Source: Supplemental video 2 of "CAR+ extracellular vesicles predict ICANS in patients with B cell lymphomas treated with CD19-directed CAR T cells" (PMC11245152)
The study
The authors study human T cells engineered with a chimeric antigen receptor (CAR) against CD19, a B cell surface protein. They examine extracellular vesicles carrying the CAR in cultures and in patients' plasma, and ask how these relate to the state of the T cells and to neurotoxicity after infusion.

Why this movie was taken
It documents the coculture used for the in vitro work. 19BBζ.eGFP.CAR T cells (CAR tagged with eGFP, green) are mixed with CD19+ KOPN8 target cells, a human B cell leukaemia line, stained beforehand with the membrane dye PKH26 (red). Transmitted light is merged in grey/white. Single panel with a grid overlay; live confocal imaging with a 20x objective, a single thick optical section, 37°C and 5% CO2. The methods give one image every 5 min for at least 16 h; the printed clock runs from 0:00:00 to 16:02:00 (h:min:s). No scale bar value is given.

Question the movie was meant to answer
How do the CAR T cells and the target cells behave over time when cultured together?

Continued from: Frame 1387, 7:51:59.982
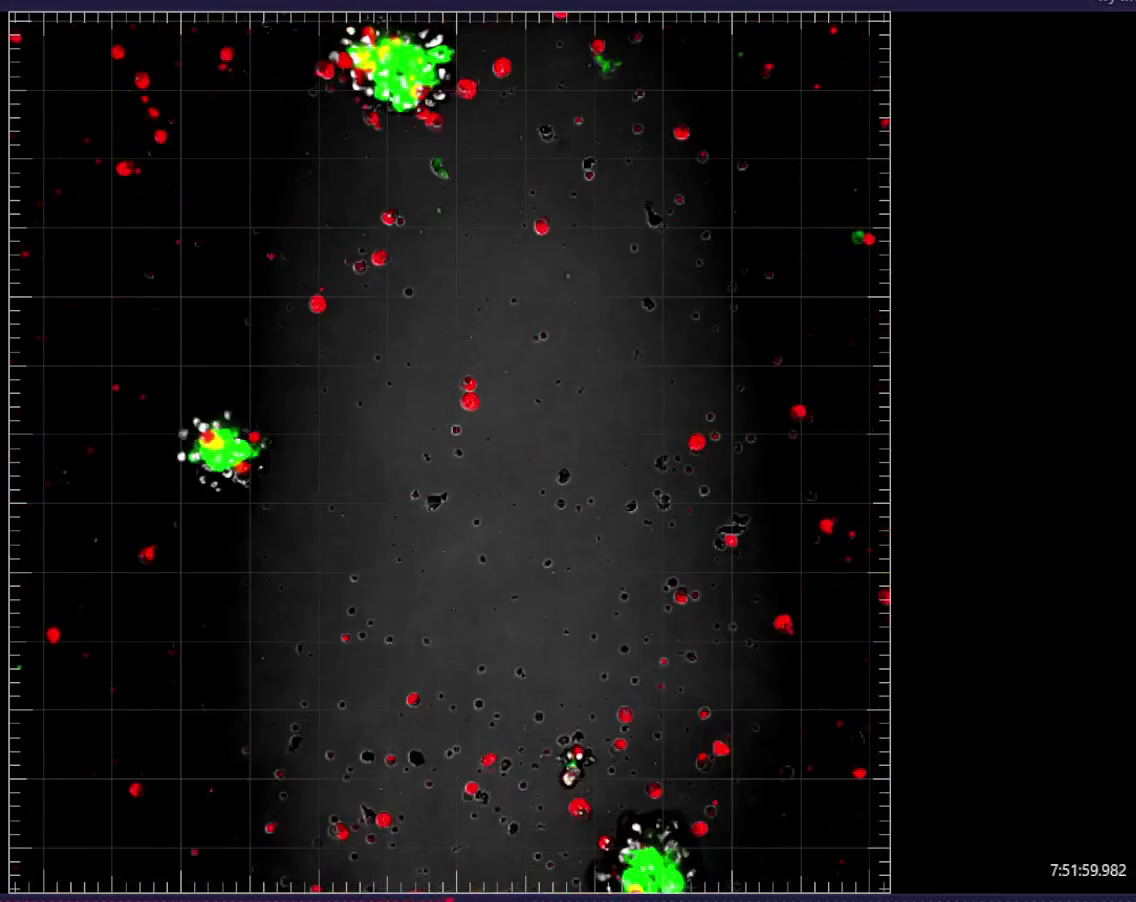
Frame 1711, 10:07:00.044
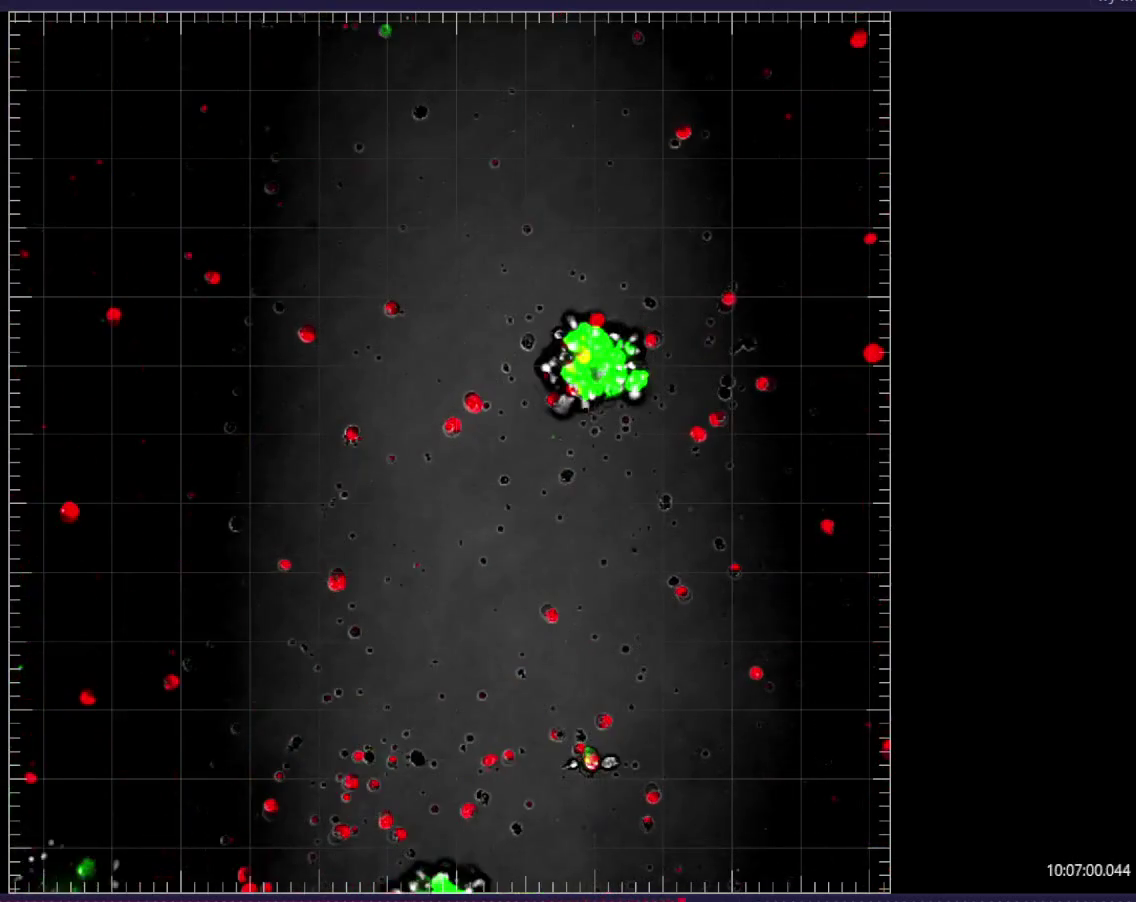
The CAR T cells stay together as cohesive aggregates, but they do not hold every target they gather. The upper aggregate collects leukaemia cells along its rim by 8:12 to 8:37, then moves on. From 8:52 a group of compact, separate targets is left behind it, so many rim contacts were loose. The released targets then drift together toward the lower border, roughly three cell diameters every five minutes, and gather there by 10:07; other targets stay fixed, so moving fluid rather than a shifting dish probably carries them. The aggregate moves against this drift until about 9:17, which requires active crawling, then turns back and slows after 9:42.

PKH26 inside this aggregate is sparse at 8:37, is seen in several patches at 8:57 and 9:17, then becomes sparse again. Reshaping can thus hide or displace targets, so loss of core signal alone is weak evidence of killing.

A looser, target-rich group appears at one side by 8:27, moves with the drift and has mostly left view by 10:07. Another aggregate slides along the lower border. Nearby, a small T cell-target group stays anchored for over two hours. Compact free targets remain, so clearance is still incomplete.

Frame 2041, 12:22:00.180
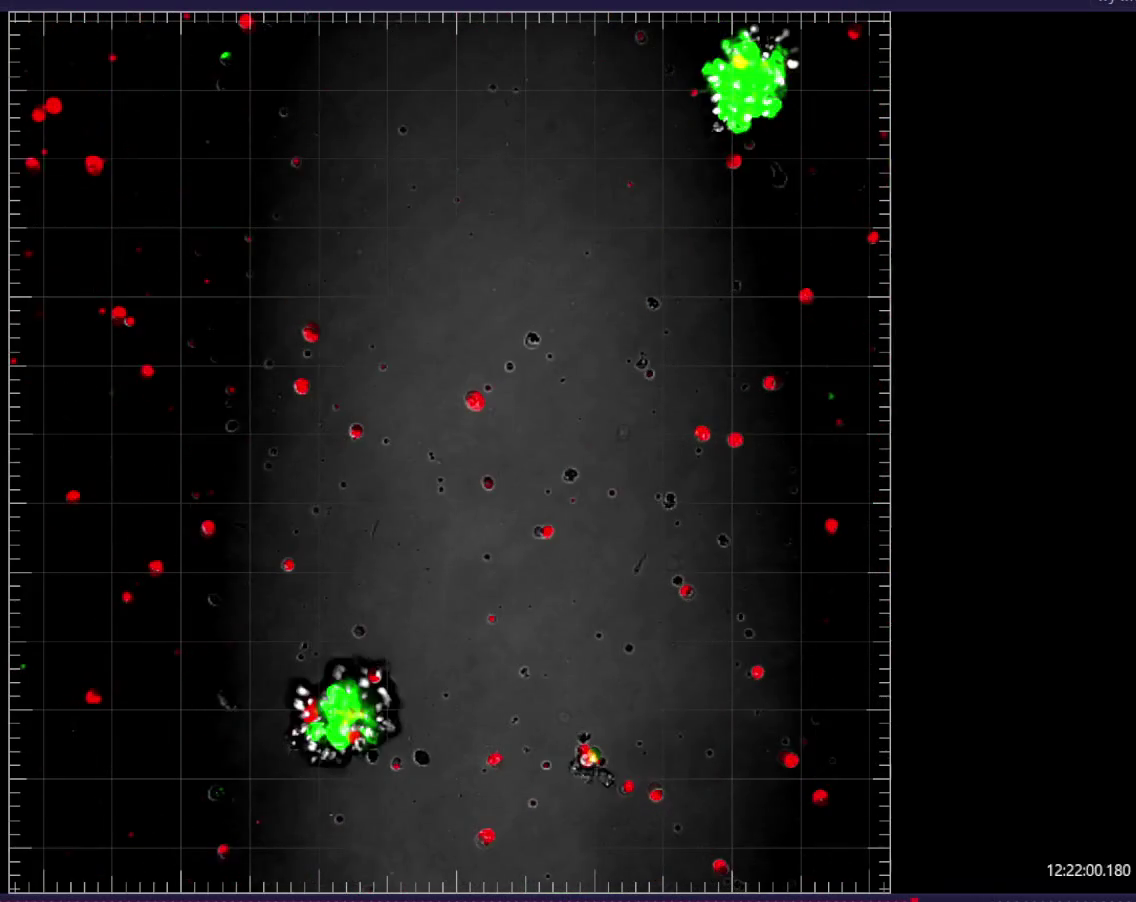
The CAR T cells show active migration most clearly now, because the upper aggregate crawls for over two hours against the drift that carries loose leukaemia cells toward the lower border. Targets at its rim change as it goes, which again suggests loose contacts. A second aggregate enters at the upper border by 11:42 and travels in successive images to the lower field by 12:22. It moves with the drift, though faster than loose targets, so flow and crawling cannot be separated for it.

The crowded patch of targets near the lower border thins sharply between 10:27 and 10:47, while the lower aggregate passes beside it. The patch had itself been brought there by the drift, and unlabelled cells and at least one target stuck nearby stay in place. Loss across the border therefore explains the thinning at least as well as capture or killing.

A dim CAR T cell doublet touches an isolated, fixed target around 11:32 and is swept on, leaving that target compact. A neighbouring target comes loose at the same time, and the two travel on together and touch around 11:57 without visible injury. Brief contact thus need not kill. The small T cell-target group remains anchored, with unlabelled cells changing shape around it.

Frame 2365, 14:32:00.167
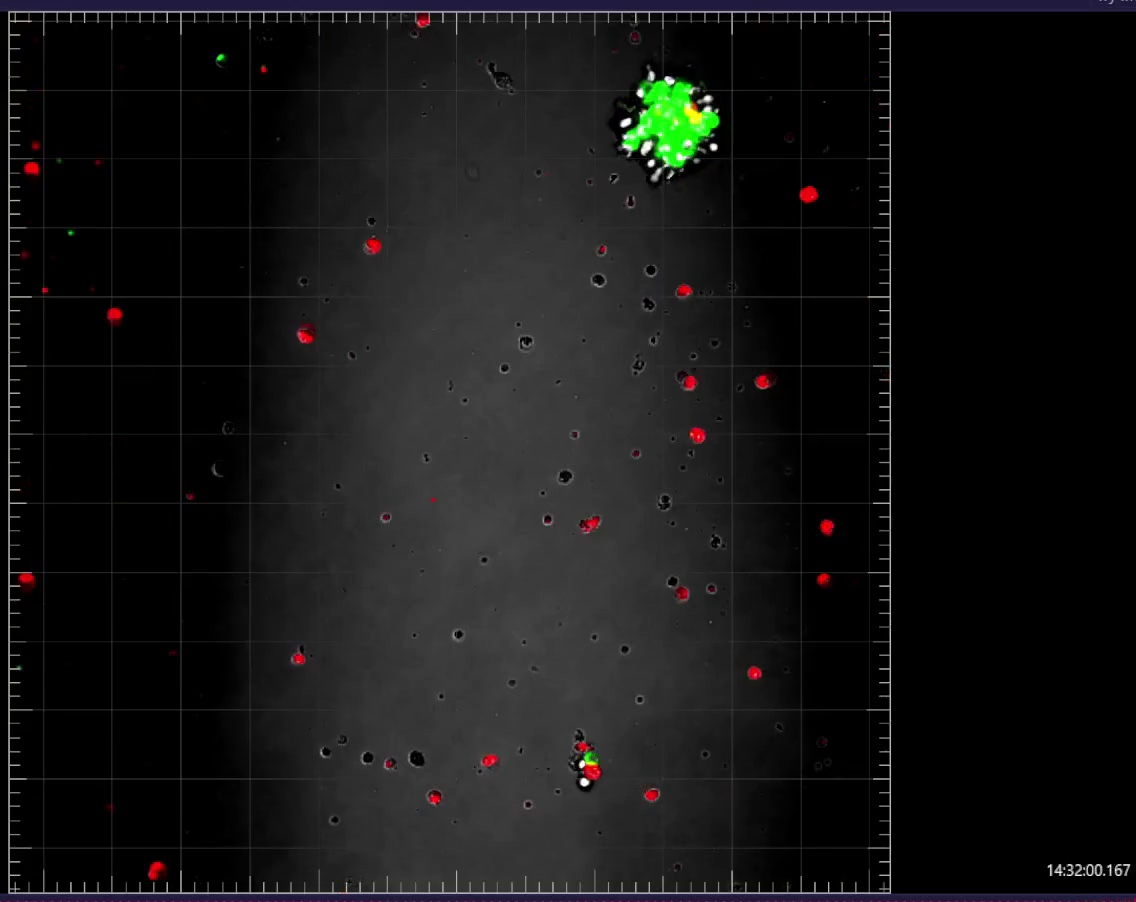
The remaining large CAR T cell aggregate stays cohesive and mobile but changes course: it moves inward from the corner until about 13:47, partly in the direction of the drift, then goes back against it by 14:32, which requires crawling. Small patches of PKH26 overlap persist in its core, so some targets are probably still held or overlain. Leukaemia cells at its rim change as it moves, again suggesting loose contacts.

The lower aggregate's CAR-bright area shrinks inside a broad refractile rim by 13:02 and partly recovers by 13:07. It then slides to the lower border by 13:12 and is gone by 13:17, so it left the field intact rather than dispersing.

A T cell doublet contacts one target at 13:47, then travels on toward the border and is gone by 14:07, with a compact target still there: another encounter without visible killing. The large central target comes loose after 13:17 and drifts away without visible attack.

The small anchored group keeps rearranging around its targets, with unlabelled cells rounding up and spreading beside it. Free targets fall by more than a third, but with loose ones drifting out and others motionless, the fall cannot be read as killing.

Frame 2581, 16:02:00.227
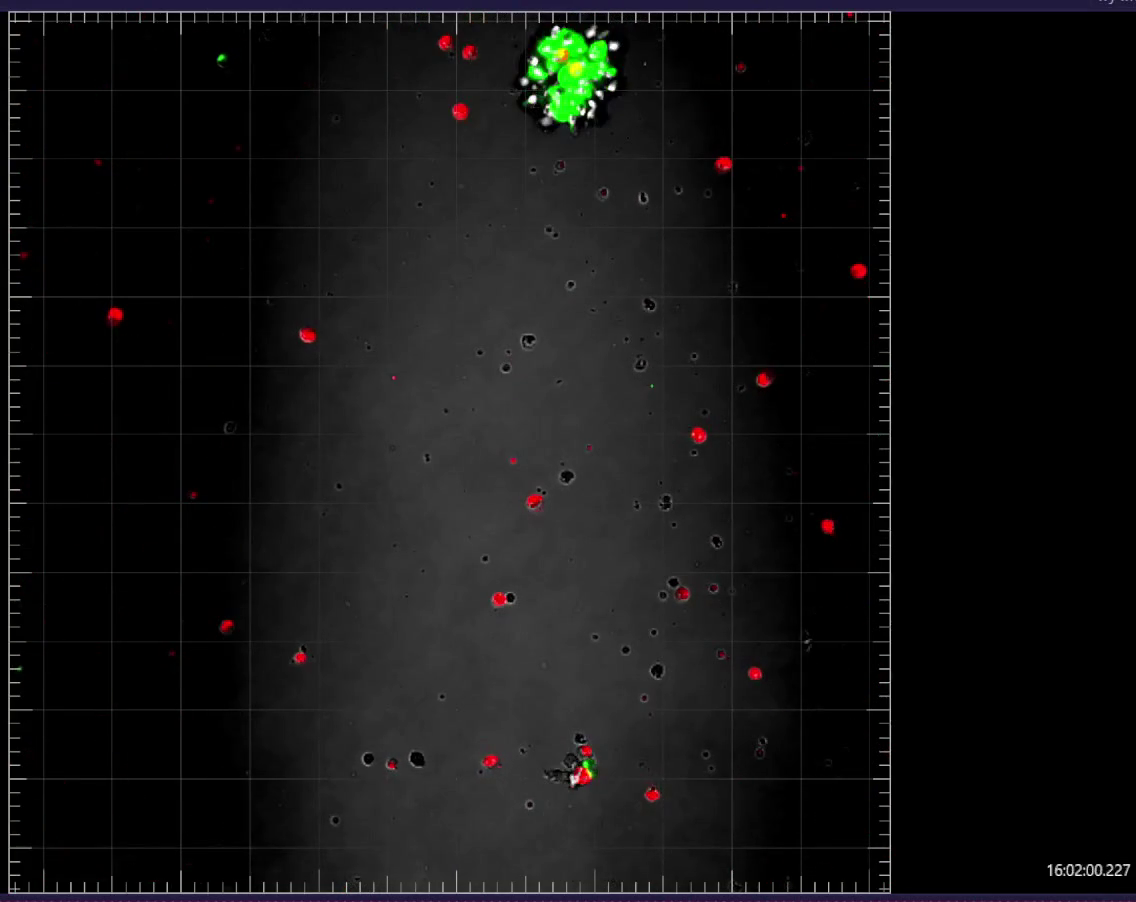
The remaining large CAR T cell aggregate is still cohesive and motile after 16 hours, but it wanders rather than homing on remaining targets. It crawls partly across the upper border by 15:02, against the drift, returns until 15:47, then turns back. Small patches of PKH26 overlap persist in its core, so some targets remain held, engulfed by the group or superimposed.

Among free leukaemia cells, about ten stay fixed and compact throughout, with no T cell nearby. Most of these have kept the same place and size for many hours, so they may be dead or inert bodies stuck to the dish rather than living escapees. The others shift toward the lower border by about three cell diameters every five minutes, far from any CAR-bright cell, so they are drifting. The number in view barely changes, as some enter while others leave.

The small anchored group still holds strongly labelled targets around its T cell. Unlabelled cells beside it are round and refractile at first, then spread and irregular by 16:02; such shape changes suggest live cells, probably untransduced T cells. Overall, the T cells pooled into cohesive aggregates and left isolated labelled bodies unengaged. Removal of labelled cells is incomplete, and killing remains unproven.

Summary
T cells carrying an eGFP-tagged CAR find CD19+ leukaemia cells by crawling and chance contact, hold them through adhesion (probably CAR-CD19 plus integrins), and then gather around them with other T cells. At 0:00 most cells were dispersed. T cell-target contacts multiplied about fivefold and levelled off by about 0:30, while free targets fell to about half by 0:58. By 1:42 mixed groups had become compact rosettes, which touched, fused and rounded up, so only a few large aggregates remained in view by 5:37. In other work, CAR T cells likewise merge small clusters into large ones around tumour cells (PMC6891905). Between about 1:30 and 3:50, small PKH26-labelled bodies rose from about 6 in the first half hour to about 50, some left where a rosette had sat, which probably reflects target breakdown. From about 2:10, loose targets drifted toward one border, so later losses and some aggregate movement are partly passive; some aggregates moved across or against this drift, which shows real motility. By 16:02 one large aggregate and one small anchored group remained among about 20 free labelled bodies.

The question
The movie answers it partly. It clearly shows the collective behaviour: dispersed cells (0:00) form conjugates (0:34), rosettes (1:42), then a few cohesive aggregates (5:37 onward), while many rim contacts stay loose and some labelled cells stay unengaged. Loss of free targets is also clear. Early loss fits capture, since contacts rose as free cells fell; the small bodies fit killing from about two hours; late loss mixes killing with drift out of view, in proportions the movie cannot give. CAR-bright area in view falls about tenfold, because aggregates leave and probably because T cells stack. There is no death marker, and CAR signalling, T cell division and vesicles cannot be judged. Without a CAR-negative control, CAR dependence is untested.

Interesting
1. The late labelled cells may not be survivors. Dead cells can retain PKH26, and about ten bodies stay fixed late in the movie, most with constant size for hours. They could be quiescent, unengaged or dead. Their immobility is clear, its cause uncertain. A viability dye, caspase reporter and CD19 staining would test it, and would also show whether the small bodies are apoptotic.

2. Unlabelled, often elongated cells are common until 1:42 but scarce by 7:52. Aggregates carry a rim of refractile bodies, and in the anchored group unlabelled cells alternately round up and spread. Untransduced T cells may therefore ride on the aggregates; confidence is moderate. A separate T cell label plus a death dye would test this.

3. Aggregates form and fuse within the first hours, when free targets hardly drift, so crawling and adhesion build them. Pooling could concentrate effectors yet reduce search coverage, which is a guess. Comparing CD19-negative targets, LFA-1 or chemokine receptor blockade and different cell densities, in a chamber without convection and with wide-field tracking, would separate migration from flow and show the effect on killing.

